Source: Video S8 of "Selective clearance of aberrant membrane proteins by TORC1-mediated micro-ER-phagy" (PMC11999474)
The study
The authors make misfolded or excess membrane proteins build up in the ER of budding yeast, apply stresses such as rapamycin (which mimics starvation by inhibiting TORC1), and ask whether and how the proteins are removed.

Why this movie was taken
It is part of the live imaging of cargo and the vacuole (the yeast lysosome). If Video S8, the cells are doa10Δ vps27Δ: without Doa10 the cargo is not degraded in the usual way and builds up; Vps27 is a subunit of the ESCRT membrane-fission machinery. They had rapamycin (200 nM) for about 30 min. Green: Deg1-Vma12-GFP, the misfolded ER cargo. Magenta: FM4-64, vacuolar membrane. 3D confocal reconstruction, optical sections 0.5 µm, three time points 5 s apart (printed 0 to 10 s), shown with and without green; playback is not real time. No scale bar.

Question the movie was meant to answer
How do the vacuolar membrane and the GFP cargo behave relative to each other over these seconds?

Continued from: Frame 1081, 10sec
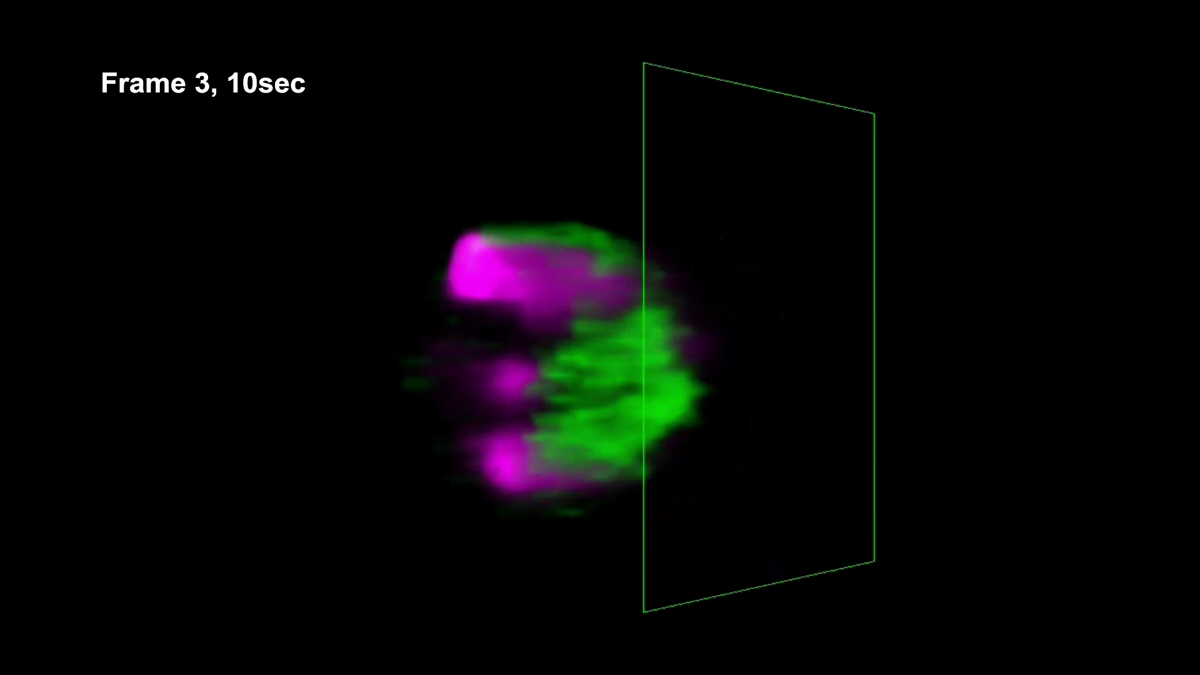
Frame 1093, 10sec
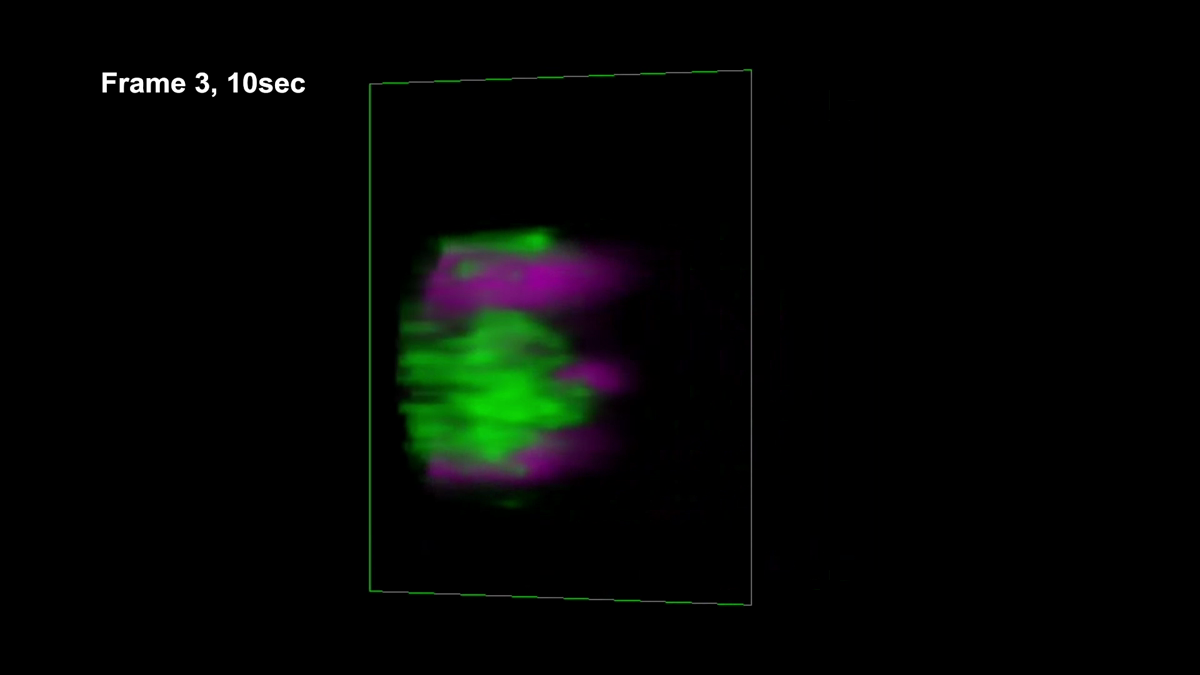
The vacuole and its cargo-bearing ER have not moved: the clock still reads 10 s. The volume has turned through edge-on, carrying the far-side vacuolar spot behind the Deg1-Vma12-GFP body and out at its deeper end, so this is neither fusion nor reappearance.

The body's outer side now faces us. Its upper part carries a small muted patch where FM4-64 overlaps the cargo, the weak outer arm seen from outside, while the lower part shows cargo with no clear FM4-64 sheet across it. Vacuolar membrane flanks the body above and below. That supports partial wrapping, although bright cargo could hide thin membrane on the lower part.

A small cargo spot emerges over the upper arm as the end of the outer strip swings toward us. This makes it more likely to be cortical ER lying on the vacuole's surface than cargo in the lumen. The cleft that split the body breaks into several streaks from this angle, so it is weaker evidence for a hollow nuclear envelope than I suggested.

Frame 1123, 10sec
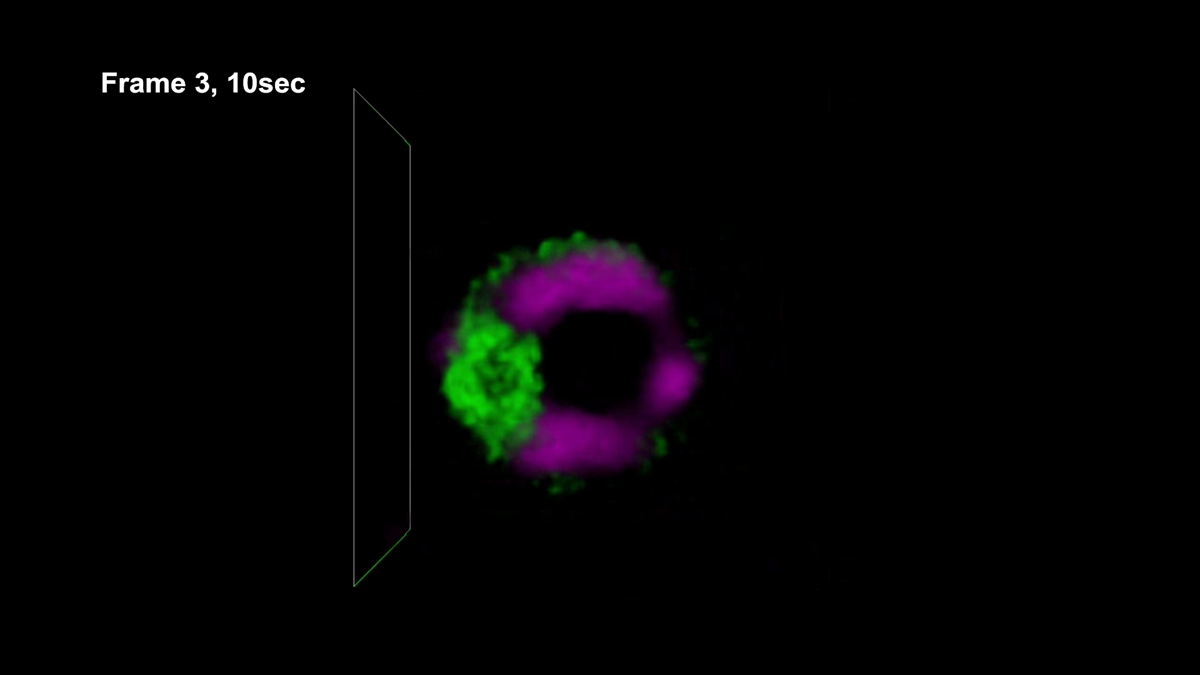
The vacuole still wraps only part of the cargo-bearing ER. The clock remains at 10 s, so the volume has turned face-on without any trafficking. During the turn, the small muted FM4-64 patch slides across the upper part of the Deg1-Vma12-GFP body and emerges beyond its outer edge, which places the weak outer arm on the body's outer surface. The lower outer side still looks uncovered, though thin membrane there could be too faint to see against the cargo.

The cargo body resolves into a rounded mesh with a brighter rim and small dark gaps near its middle. This again favours nuclear envelope over folded ER, without showing a clear shell. Beaded cortical ER follows the upper arm and nearly reaches the body, with the bridging signal inside the faint outer arm in this projection. A continuous ER network is therefore plausible again, though depths may overlap. The central space remains free of visible cargo, so neither delivery nor ESCRT-dependent closure is shown.

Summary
Yeast ER normally disposes of Deg1-Vma12-GFP through Doa10 and the proteasome. If these are doa10Δ vps27Δ cells, that route is closed and the cargo builds up. Rapamycin inhibits TORC1 and, in other work, promotes autophagy, including microautophagy, in which the vacuolar membrane engulfs material. ESCRT proteins are needed for some of its forms (PMC7542719), although ER whorls still entered the vacuole in ESCRT mutants (PMC4163648).

At 0 s, the FM4-64-stained vacuole, about 4.5 µm across, curved around a rounded, cargo-rich ER body about 2 µm in size, probably nuclear envelope. Upper and lower arms flanked it, a weak outer arm covered part of its outer side, and a fainter trace ran on toward the lower arm. At 5 s and 10 s the body stayed in the same recess, still partly wrapped. A membrane-rich spot stood on the vacuole's far wall at all three times; only the wall beside it dimmed. From 0 to 10 s FM4-64 fell by about a third while cargo rose by about half or more, most likely because the cell shifted through the optical sections. Thin cargo strips outside the vacuole are probably cortical ER. Other apparent motion came from rotation and digital cutting. I saw no closure, fission or cargo loss.

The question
Partly. The vacuolar membrane and the main cargo body stay closely apposed over 10 s, with the vacuole wrapping the body, apparently incompletely, and no clear net movement between them. The face-on views at 0 s and 10 s show this best, and the oblique views at 0, 5 and 10 s show vacuolar arms flanking cargo in depth. The cargo-hidden views reveal the outer arm at all three times. Another movie from the paper shows what appears to be the same cell in 18 successive views, about 85 s if the 5 s spacing holds. The body stays in its recess throughout, while both signals rise and fall in opposite directions and recover, which supports a sampling cause for the brightness changes.

The movie does not show whether the wrapping is active uptake, stalled microautophagy or stable nucleus–vacuole contact. Three time points are too few, weak membrane may be missed, and the stack cuts off part of the vacuole. Without a comparison strain, no role for Vps27 can be inferred.

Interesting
1. The wrapped ER is probably nuclear envelope: it is nucleus-sized, with a brighter rim and patchy middle in some views. The vacuole might then be engaging nuclear ER at nucleus–vacuole junctions. Confidence is moderate. A nucleoplasmic marker would test identity; deleting NVJ1 would test whether junctions hold the wrapping.

2. FM4-64 stains the vacuole unevenly, with a far-side spot at 0, 5 and 10 s and a weak outer arm. The spot could be a lipid domain, a thicker part of the wall or, if Vps27 is missing, a class E endosome beside the vacuole, where Vph1 piles up in vps27Δ cells (PMC7542719). Its persistence is clear, but confidence in any one identity is low. An endosomal marker, and a vacuolar membrane marker such as Pho8 that bypasses endosomes, would separate these.

3. Cortical ER follows the upper arm and nearly reaches the main body. The cargo may occupy one connected network, so wrapped ER need not be detached; in other work, ER whorls in vacuolar invaginations were sometimes still connected to the cell cortex (PMC4163648). Confidence in continuity is low to moderate, and the strip's brightening by 10 s is probably a sampling effect. Photobleaching the strip while monitoring the body, plus electron tomography, would test it.

